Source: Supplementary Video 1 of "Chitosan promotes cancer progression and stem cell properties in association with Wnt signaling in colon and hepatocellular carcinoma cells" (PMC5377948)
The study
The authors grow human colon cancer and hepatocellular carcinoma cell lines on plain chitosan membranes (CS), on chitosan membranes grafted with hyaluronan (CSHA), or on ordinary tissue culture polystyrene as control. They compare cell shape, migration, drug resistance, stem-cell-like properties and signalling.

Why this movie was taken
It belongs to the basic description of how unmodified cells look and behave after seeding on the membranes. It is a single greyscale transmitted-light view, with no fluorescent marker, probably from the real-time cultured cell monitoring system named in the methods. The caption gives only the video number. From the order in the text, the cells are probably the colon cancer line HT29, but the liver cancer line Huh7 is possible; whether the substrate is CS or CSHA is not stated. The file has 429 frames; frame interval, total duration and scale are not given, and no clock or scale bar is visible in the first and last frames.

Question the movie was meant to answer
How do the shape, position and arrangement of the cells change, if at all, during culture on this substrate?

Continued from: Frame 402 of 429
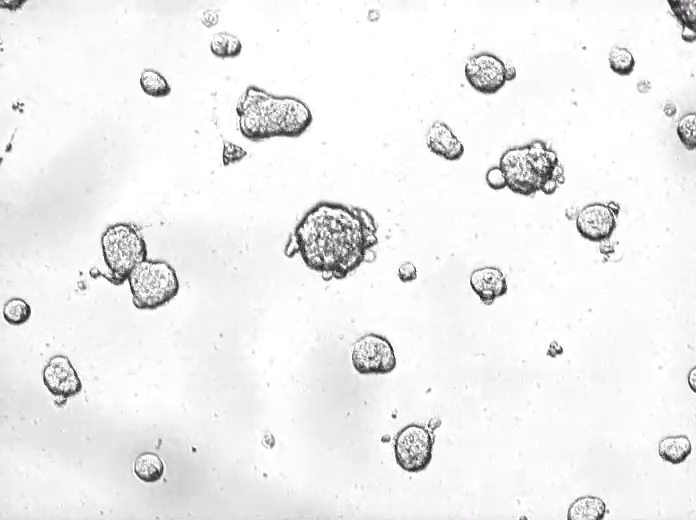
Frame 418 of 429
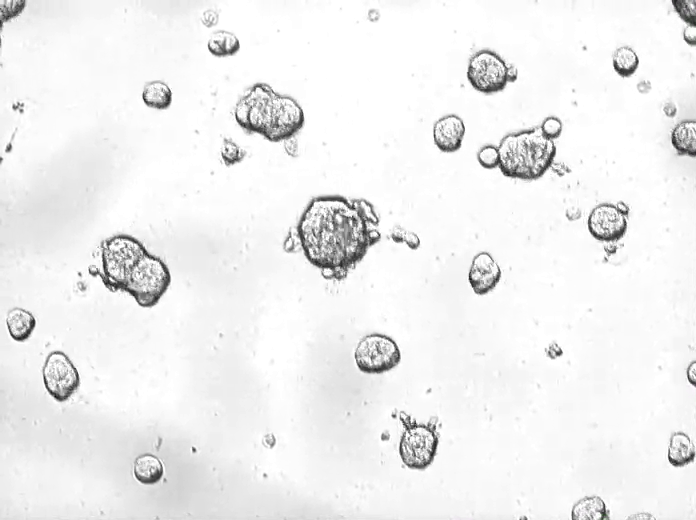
Fusion of the two large left-hand aggregates now moves past simple contact. Their sharp cleft persists to about frame 413, then fills by frame 418, leaving one outline with a shallow notch. The late, quick closure fits junctions first accumulating, then cortical tension drawing in the free edges.

The right-hand group smooths its knobbly surface by frame 413, but two clear round bodies remain at its ends and fragments lie beside it. They resist resorption, so large blebs or swollen, failing cells are more likely than live cells about to rejoin. The upper-left aggregate does the reverse, shortening into distinct lobes and shedding a pale piece by frame 413.

The lone cell near the central mass moves about two of its own diameters toward that mass while repeatedly changing shape, and from about frame 411 it is two similar round lobes, drawn further apart by frame 418. Division is now the simplest reading, though blebbing motility is not excluded. Fine threads below the central mass, probably retraction fibres, suggest local grip. The pale group frays at frame 415, then smooths into an oval. Nothing spreads stably.

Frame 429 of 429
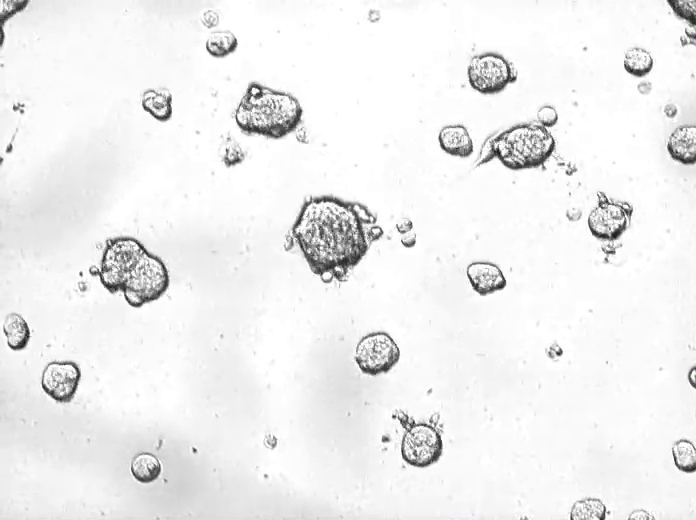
A cell at the end of the right-hand group probably gains brief, fluctuating traction on the membrane. Its clear round body turns irregular at frame 421, becomes a wedge by frame 424 and a thin, pointed sheet at frame 425. The sheet partly shrinks by frames 426 to 427, then tapers out again as a thin process that is present at the end. This weakens my reading of it as a bleb or failing cell: a rounded cell pushing out and withdrawing an actin-driven protrusion fits, although a collapsing swollen cell held by retraction fibres could look similar. The clear body at the other end stays round.

Cohesion still smooths the upper-left aggregate, whose lobes merge by about frame 425 apart from a small ringed body at its edge, while the left-hand fused pair keeps its notch. The small group at upper left loosens into lobes. The pale group turns angular but keeps a smooth edge, while the round group to its right raises short projections. The two bodies from the lone cell stay side by side and similar in size, as daughters would.

The movie ends with separate, compact, often mobile aggregates rather than a flat sheet. Across the culture, cell-cell cohesion and cortical tension have mostly outcompeted membrane adhesion, with contacts remaining reversible and local grip possible.

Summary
These carcinoma cells adhere to one another more effectively than to the chitosan-based membrane, so a scattered suspension becomes a set of compact, mobile aggregates. Cadherin junctions and actomyosin tension probably drive this, though neither is labelled; in three mammary cell lines, blocking E-cadherin prevents spheroid formation (PMC6361217). At frame 1 nearly all cells are separate spheres, alone or in loose groups. By frames 10 to 19 many touching cells have compacted, and neighbouring doublets have merged by frame 46. Collision and capture then build larger groups, and by frames 159 to 180 whole aggregates are fusing into a lobed central chain. That chain shortens and thickens by frame 206, loses its two-lobed outline by about 252, and is a near-sphere by 370.

Cohesion is reversible throughout: groups loosen, bulge, release cells and tighten again. Late fusions join two upper-left bodies (354 to 370) and two large left-hand aggregates (393 to 418), the latter still notched at 429. Division almost certainly adds cells, since large single cells split into equal pairs around frames 17 to 22, and a few cells probably die. Spreading is rare: one cell pushes out a fluctuating thin sheet from about frame 424, and another, probably dying, is held in a three-cornered shape from frame 343.

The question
The cells change greatly in arrangement and position but little towards flat spreading. Separate spheres (frame 1) become fewer, larger, mostly smooth aggregates (206, 281, 370, 429). Counting touching cells as one, and including some debris, separate bodies fall from about 63 at frame 1 to about 34 by frame 199, then stay near 28 to 34, while their median footprint roughly doubles. Most gathering therefore happens in the first half, and later change is mainly fusion, loosening and reshaping. Groups migrate, pivot and fuse, while several single cells hardly move. The endpoint is a field of separate spheroid-like bodies rather than a sheet.

The movie answers the descriptive question clearly for this field, although height is only inferred from dark rims and rates per hour cannot be calculated. It answers the role of the substrate only partly. In the paper's second movie, cells flatten and extend pointed processes, so comparable imaging can show spreading, but neither movie's cell line or substrate is stated. Without a matched polystyrene control, the membrane's and hyaluronan's effects cannot be judged.

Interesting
First, aggregates alternate between loose and compact states, sometimes abruptly (180 to 206, 237 to 242, 291 to 301). This could reflect pulses of actomyosin tension, junction turnover or mitosis. I am confident of the shape changes, but not of the cause. Because a compacted group can look like one large cell, reopening is easily mistaken for division. Myosin reporters, E-cadherin-GFP and a histone marker, with blebbistatin or E-cadherin blockade, would separate these.

Second, small bodies persist around the central mass from about frame 226, yet some along its lower edge are taken in at 375 to 382. They may mix live, poorly adhesive cells with blebs and dying fragments. I am moderately confident of a mixture; annexin V, a caspase reporter and membrane labelling would test it.

Third, a round cell on the right-hand group becomes a thin sheet at frame 425, partly withdraws it by 427 and extends a tapered process again by 429. Local matrix deposition might allow traction, but a collapsing cell on retraction fibres is possible. Confidence is low, from one example. LifeAct imaging, fibronectin staining and integrin or CD44 blockade, over longer culture, would help.

